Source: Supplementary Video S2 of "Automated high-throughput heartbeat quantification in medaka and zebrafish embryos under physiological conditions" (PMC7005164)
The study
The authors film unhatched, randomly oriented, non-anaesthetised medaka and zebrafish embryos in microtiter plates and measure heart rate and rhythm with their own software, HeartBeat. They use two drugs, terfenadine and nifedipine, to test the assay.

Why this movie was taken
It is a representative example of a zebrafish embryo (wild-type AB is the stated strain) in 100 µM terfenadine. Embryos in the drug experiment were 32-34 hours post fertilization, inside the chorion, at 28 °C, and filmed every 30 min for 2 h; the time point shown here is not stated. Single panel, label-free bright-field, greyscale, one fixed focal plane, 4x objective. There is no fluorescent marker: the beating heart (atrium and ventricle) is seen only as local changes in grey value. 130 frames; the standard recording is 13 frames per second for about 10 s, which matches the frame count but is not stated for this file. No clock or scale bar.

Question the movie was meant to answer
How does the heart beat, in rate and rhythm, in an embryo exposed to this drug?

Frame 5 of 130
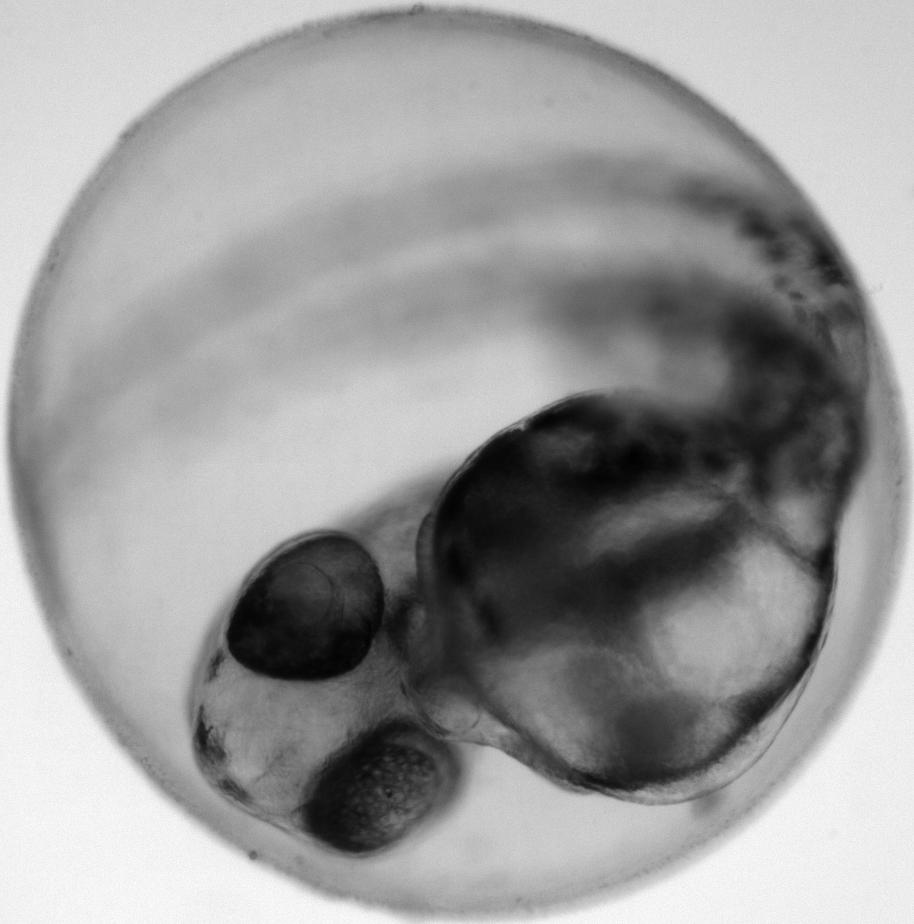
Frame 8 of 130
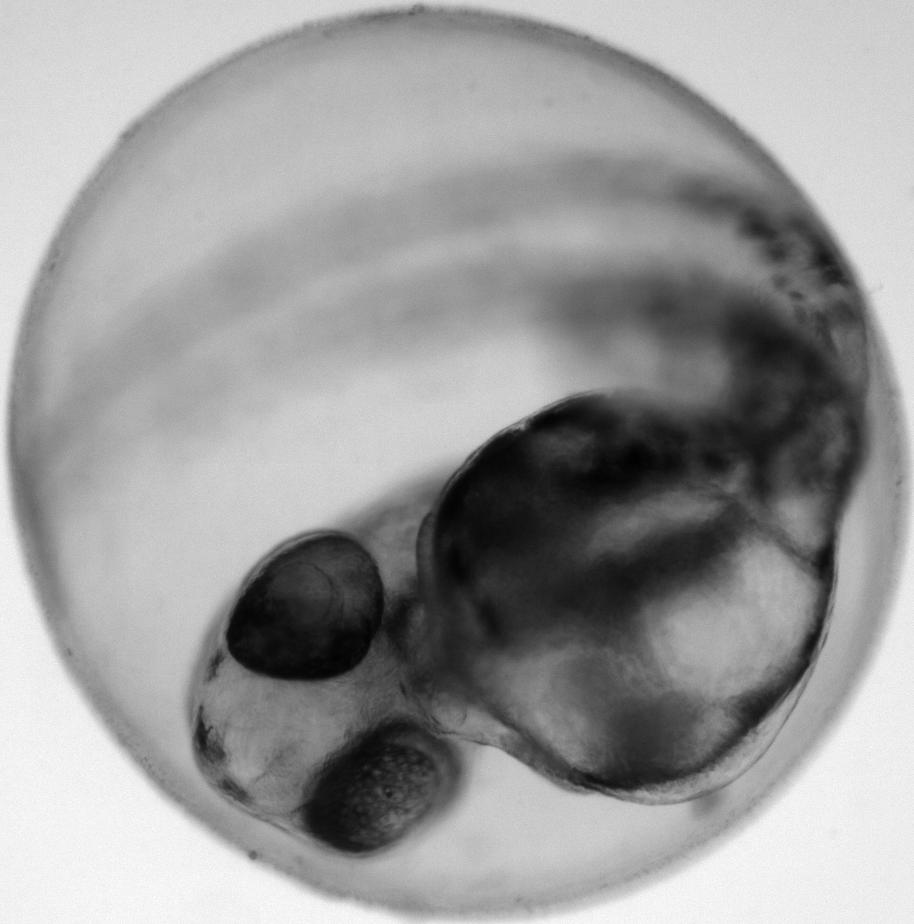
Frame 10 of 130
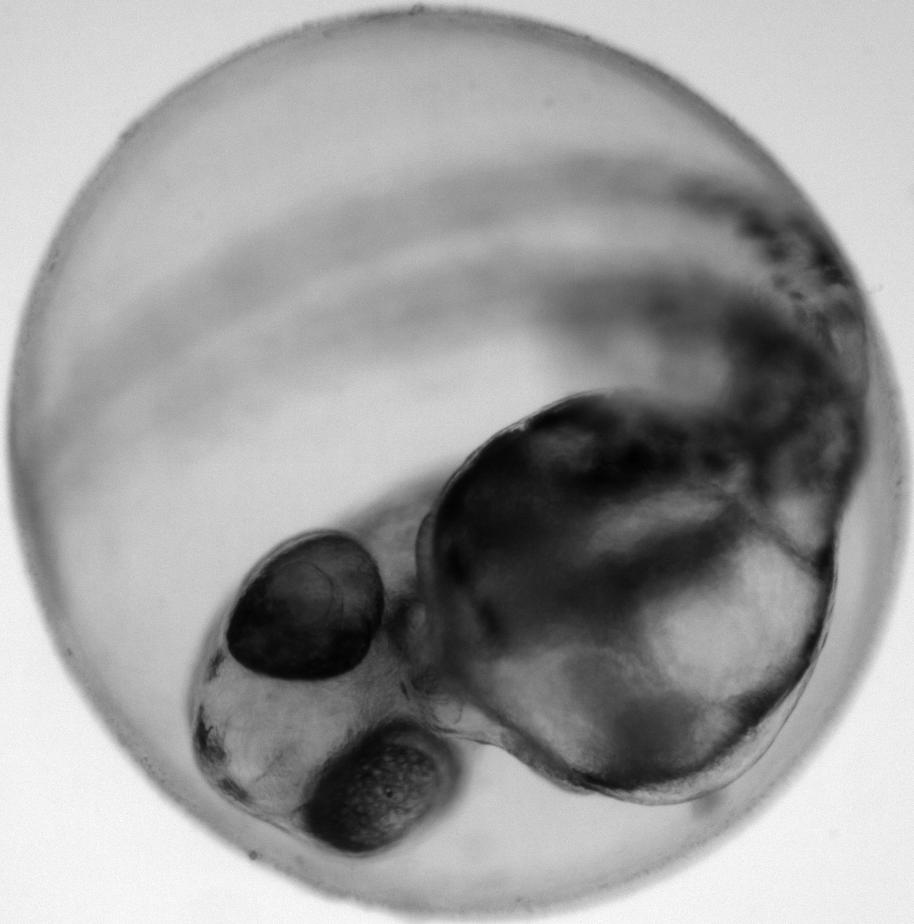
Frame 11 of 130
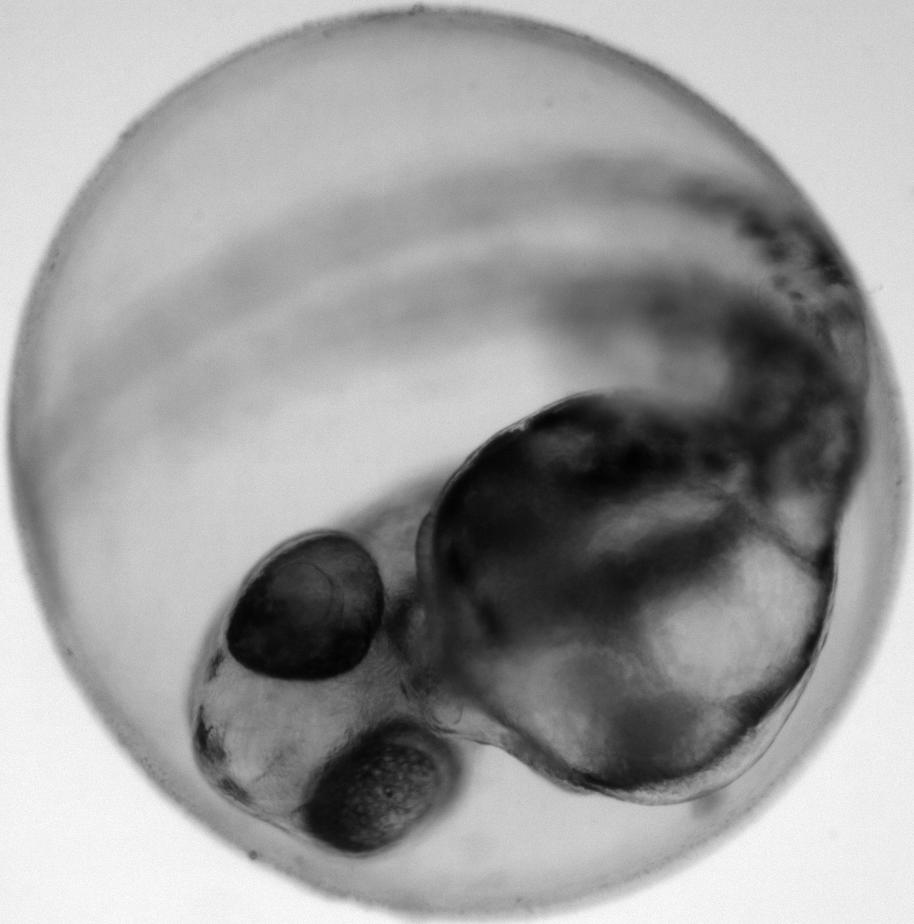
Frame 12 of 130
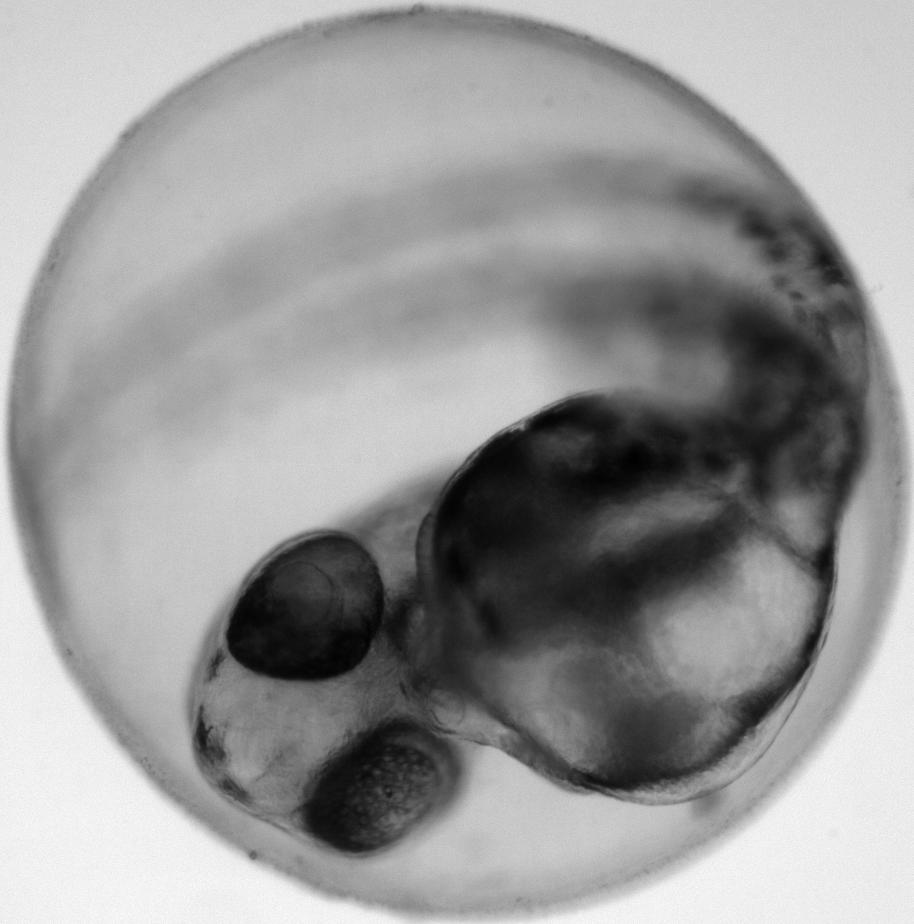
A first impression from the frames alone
The extra oval movement falls at the ventricle's smallest outline in every cycle, about half a cycle from the answered one. Seen: the oval shifts once with the chamber widest (5, 14, 23, 32 ... 121, 130) and once with it smallest (10, 19, 28, 37 ... 117, 126), with no cycle missed. Known: terfenadine delays repolarisation, and 2:1 responses occur in explanted zebrafish hearts. Inference: if the oval is atrial, the unanswered impulse always arrives while the ventricle is still mechanically contracted and probably refractory, with no drift toward 3:2 or 1:1. That suggests the ventricular refractory period outlasts one atrial interval with a wide margin. Block in the atrioventricular canal from calcium-channel inhibition would look the same here.

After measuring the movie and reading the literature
Blocked heartbeat arrives while the ventricle is squeezed
In one terfenadine-treated zebrafish embryo, all 14 unanswered atrial-type movements came while the ventricle was at its smallest; this pattern is already in print and attributed there to delayed electrical recovery.

What could not be tested comes first: there is no voltage, no calcium and no untreated movie, so refractoriness and the drug's target are inferred. What can be seen is timing.

In this one zebrafish embryo the ventricle cycles every 8.89 frames, while the pale oval beside the far eye moves mainly at twice that rate. In 14 of 14 cycles the unanswered oval event comes with the ventricular wall within 6% of its smallest radius, and the answered one near its widest. No event is missing; the spacing is 4.62 and 4.29 frames. The observation is confirmed.

Several measurements limit it. The oval moves a fraction of a pixel, partly because the head rocks. After subtracting eye motion the unanswered event persists in 14 of 14, but the answered one is weak, near or below zero in 5 of 14. The oval is an atrial-type readout, not proven atrium. The smallest outline is not an independent clock either: the wall contracts, pauses, then steps inward again as the unanswered event begins, in 6 of 6 cycles sampled well enough to test. And near-half-cycle timing is what a regular atrium must give at 2:1.

The medaka movie, where the atrium is plainly visible, repeats the relation: 10 of 10 scored unanswered atrial beats meet the smallest ventricle, which then refills abruptly.

The best explanation is 2:1 block because delayed ventricular repolarisation leaves the ventricle refractory, and still contracted, at every second impulse. Most of the weight comes from print: QT prolongation with 2:1 block under terfenadine and sensitisation by longer action potentials. Calcium-channel block in the canal would give the same count and is not excluded. The 'wide margin' fails: allowing for the AV delay, the blocked impulse would arrive about as relaxation starts, and absence of drift shows only a stable ratio.

The source paper names 2:1 block and cites both movies. Its drug figures, 6 and 7, plot only rates; the other figures opened and the supplement passages do not show the phase relation. The finding is nevertheless already known: PMC8533351 states that in terfenadine-treated larvae the ventricle remained contracted during the missing excitation, suggesting refractoriness from delayed repolarisation. What remains new is an earlier embryo, a shorter exposure, a medaka example and a small mechanical detail. I score it low.

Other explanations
Block in the AV canal from calcium-channel inhibition: same 2:1 count and timing; a long systole is not predicted by it alone, but no control duration exists, so untested. About 0.2. | Oval is passive tissue tugged by both chambers: partly true (head rocks at twice the ventricular rate, and the answered event is weak after correction); does not explain S1, where the atrium itself is seen contracting twice. As the whole explanation about 0.05. | A weak second ventricular contraction making the second inward step: it starts with the extra event rather than about 0.15 cycle later, which favours passive displacement; not excluded. About 0.05. | Sampling or compression artefact: event frames drift smoothly with the 8.89-frame period and fold cleanly. Below 0.01.

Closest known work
Nearest: PMC8533351 (opened): larvae treated at 3 dpf with 10 µM terfenadine for 24 h, 94% in 2:1 block; 'During the missing ventricular excitation, the ventricle remained contracted, suggesting that it was in refractory period due to a prolonged plateau phase and delayed repolarization.' Same observation, same inference; age, dose, exposure and imaging differ. Left as new: an earlier embryo with shorter exposure, a medaka example, and a two-step inward wall movement. PMC3620317 (opened): ECG at 3 dpf, terfenadine and haloperidol, QT prolongation and 2:1 block attributed to zERG; no mechanical phase in passages read. PMC5090966 (opened): M-mode of both chambers with terfenadine block in sensitised embryos, patch clamp showing longer action potentials. PMC7005164 (source, opened): names 2:1 block.

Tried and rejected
Rigid head motion as the full cause (eye 0.12 px at twice the rate, rim 0.39 px). Repeated frames: no difference near zero. Yolk rim as atrial readout: drift plus rocking. Exactly equal intervals: 0.52/0.48 by the oval, possibly mechanical. Answered oval event as a clean marker: weak after head correction. Two-step contraction in all 14 cycles: only 6 testable. Literature searches brought nothing closer than PMC8533351.

